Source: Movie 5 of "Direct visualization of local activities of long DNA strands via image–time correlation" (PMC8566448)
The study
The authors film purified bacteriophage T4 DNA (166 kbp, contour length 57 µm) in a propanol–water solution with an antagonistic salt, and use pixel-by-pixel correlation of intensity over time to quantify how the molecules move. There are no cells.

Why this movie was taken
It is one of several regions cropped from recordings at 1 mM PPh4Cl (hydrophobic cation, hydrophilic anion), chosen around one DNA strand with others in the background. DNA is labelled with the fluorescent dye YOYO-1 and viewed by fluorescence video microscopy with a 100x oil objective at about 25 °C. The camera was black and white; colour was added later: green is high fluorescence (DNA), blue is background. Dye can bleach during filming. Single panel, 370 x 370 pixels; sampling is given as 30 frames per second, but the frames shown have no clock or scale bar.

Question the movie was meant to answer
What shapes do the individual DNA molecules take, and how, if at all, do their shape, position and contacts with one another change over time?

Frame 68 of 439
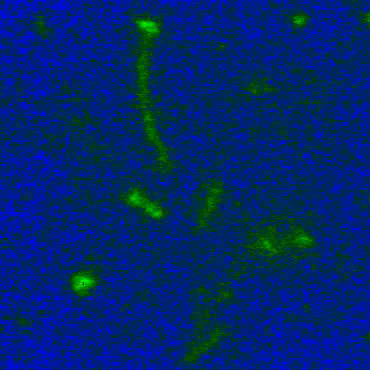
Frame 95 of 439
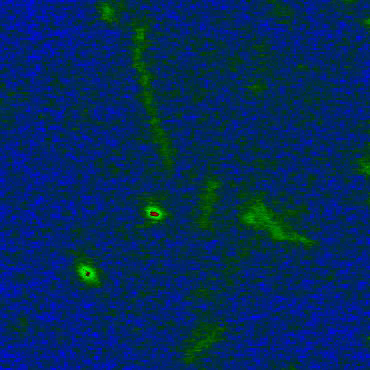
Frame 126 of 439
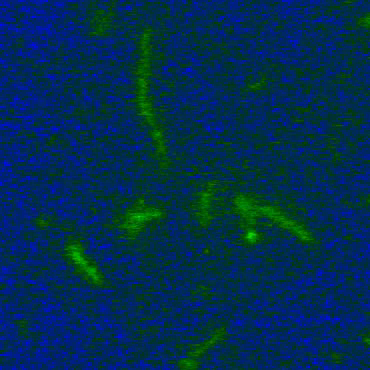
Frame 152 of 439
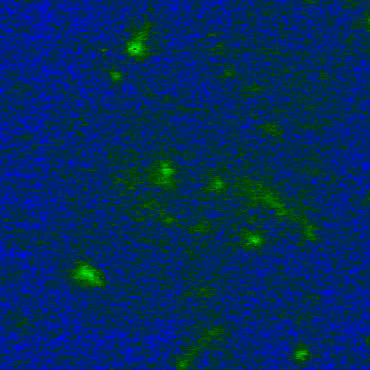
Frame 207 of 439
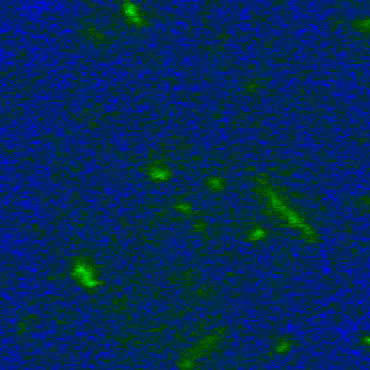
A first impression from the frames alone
Three neighbouring DNA molecules fail within about half a second. Seen: the central segment parts at 132-133, the long strand at 136-137, and the short rod begins dissolving into haze near 144. All had survived more than four seconds, and they lie close together. Independent random photocleavage does not predict such local clustering, although with so few events chance is quite possible. Inference: a mechanical link (shared molecule, crossing or invisible bridge) could pass one failure to the next, or they may have received a similar light dose and reached breakage together. YOYO-1-sensitised double-strand breakage is known for T4 DNA (PMC5561226), but neither cause nor coupling is tested here.

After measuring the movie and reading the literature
Two DNA strands snap, a third unravels nearby
Two neighbouring dye-stained DNA strands snap about a quarter of a second apart and a bunched-up third molecule then comes loose; no physical link between them was found, and ordinary light damage happening close together by chance is the likeliest, though untested, reason.

What could not be tested comes first: light dose, oxygen scavenger and the uncropped recording are out of reach, so the cause is inferred. One test leans against chance: the three events are closer together in space than random timing usually gives (0.4-4.8%, post hoc).

DNA held at two points on glass springs back if both strands are cut. That happens in two of the three claimed failures. The central segment is whole in frame 132 and two fixed dots in 133. The long strand is whole in 136, has a ~5.5 um gap in 137, and its halves recoil while total light is kept. The short rod is different: between 140 and 142 it loses its bright core and spreads into haze. It unravels or lets go; no cut is seen.

The clock needs correcting. Fig. 9 spreads this file over 29 s and its 5 s image is frame 76, so it runs at about 15 frames per second. The onsets span ~0.6 s, after ~8.8 s of survival.

Movie 6 is the same recording shifted by 180 pixels; stitching both gives a wider field with about nine breaks or releases. Some three of nine fall within nine frames in 9% of random simulations, 25% under the two-step kinetics published for YOYO-1 and T4 DNA. Two objects 57 um apart also let go together near 239-240.

A mechanical relay has little support. No bridge is resolved, though a faint one beside the bright rod would be missed. The strand's lower end is displaced at 133, but in one of seven bands and starting earlier. One visible bridging strand snapped near 99 without followers. In Movie 7 a strand broke at 149-150 and no neighbour failed; in Movie 2 a joined arm outlived the break.

The long strand was also altered before the central segment broke: a bead appeared at 128-129 and the break came at its edge. But a bead precedes only 1 of 4 long-strand scissions seen, and beads sat on strands elsewhere without harm.

Lone scission is ordinary here: 3 of 3 other recordings show it, and the paper draws it in Figs 13 and 16. With a 365 nm lamp and 1 uM YOYO-1, independent light damage is the best account of this one cluster.

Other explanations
1. Mechanical link passing failure on: ~10%. FOR: compactness in space; the lowest part of the long strand (y 160-180) is 6.8 px left at 133, matched by 1 of 117 earlier frames. AGAINST: 1 of 7 bands only, shift already starting at 131-132, step at 132-133 only z = -1.3; rod and right-hand structure show no unusual jump (25th and 81st percentile). No bridge is resolved in the averaged 80-132 image, but profiles beside the bright rod are swamped by its blur, so a thin or out-of-focus bridge is not excluded. A visible bridging strand snapped at 98-100 and its neighbours stayed for >2 s (1 of 1). In Movie 2 the joined left arm outlived the right strand's break by >100 frames. In Movie 7 no neighbour failed.
2. Bead weakening the long strand: ~8%. FOR: bead 8 frames before the break and at its edge. AGAINST: no bead seen before break in the other three long-strand scissions (Movies 2, 7, 9: bead in 1 of 4 in all), and beads or bumps that caused no break at the time (this strand ~52-60; Movie 9 ~90-150).
3. Local light or flow disturbance: ~10%. Not measured locally; display brightness varies smoothly over the field, and the right rod and bottom segment persist through 132-151.
4. Splice, focus or bleaching artefact: <2%; ends recoil with intensity kept.

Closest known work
PMC5561226 (opened): real-time double-strand breakage of single T4 DNA with YOYO-1 as photosensitiser; log survival falls as t squared; shares author Yue Ma. Same: DNA, dye, light-induced scission by microscopy. Differs: less dye, antioxidant added, DNA in solution, neighbour timing not analysed in what was read.
PMC8566448 (source, opened): disconnection in Figs 13 and 16, no coupling or photochemical cause given in what was read.
PMC6868158 (search opening only, not opened): intercalating dyes often cause photo-induced DNA breakage.
Searches for correlated breakage of neighbours returned nothing relevant. Left as new: only this one close coincidence in time and space.

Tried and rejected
Automated step-loss detector: finds 133 and 137 (T=19.7) but also fires on every mobile rod; unusable as an unbiased break list. Faint-line strip trace failed to show the 98-100 break that frame views show. Weakest-point drop statistic on five strands failed its positive control (gave 42, not 137, for this strand) and the Movie 7 path was misplaced; only the kymograph images and frame views were used. Doubled-strand idea for the bead: intensity below it does not halve before 137. Displacement coupling at 133: one marginal band of seven. Bead as a general precursor of breaks: 1 of 4 long-strand scissions. Movie 6 as replicate: same frames.

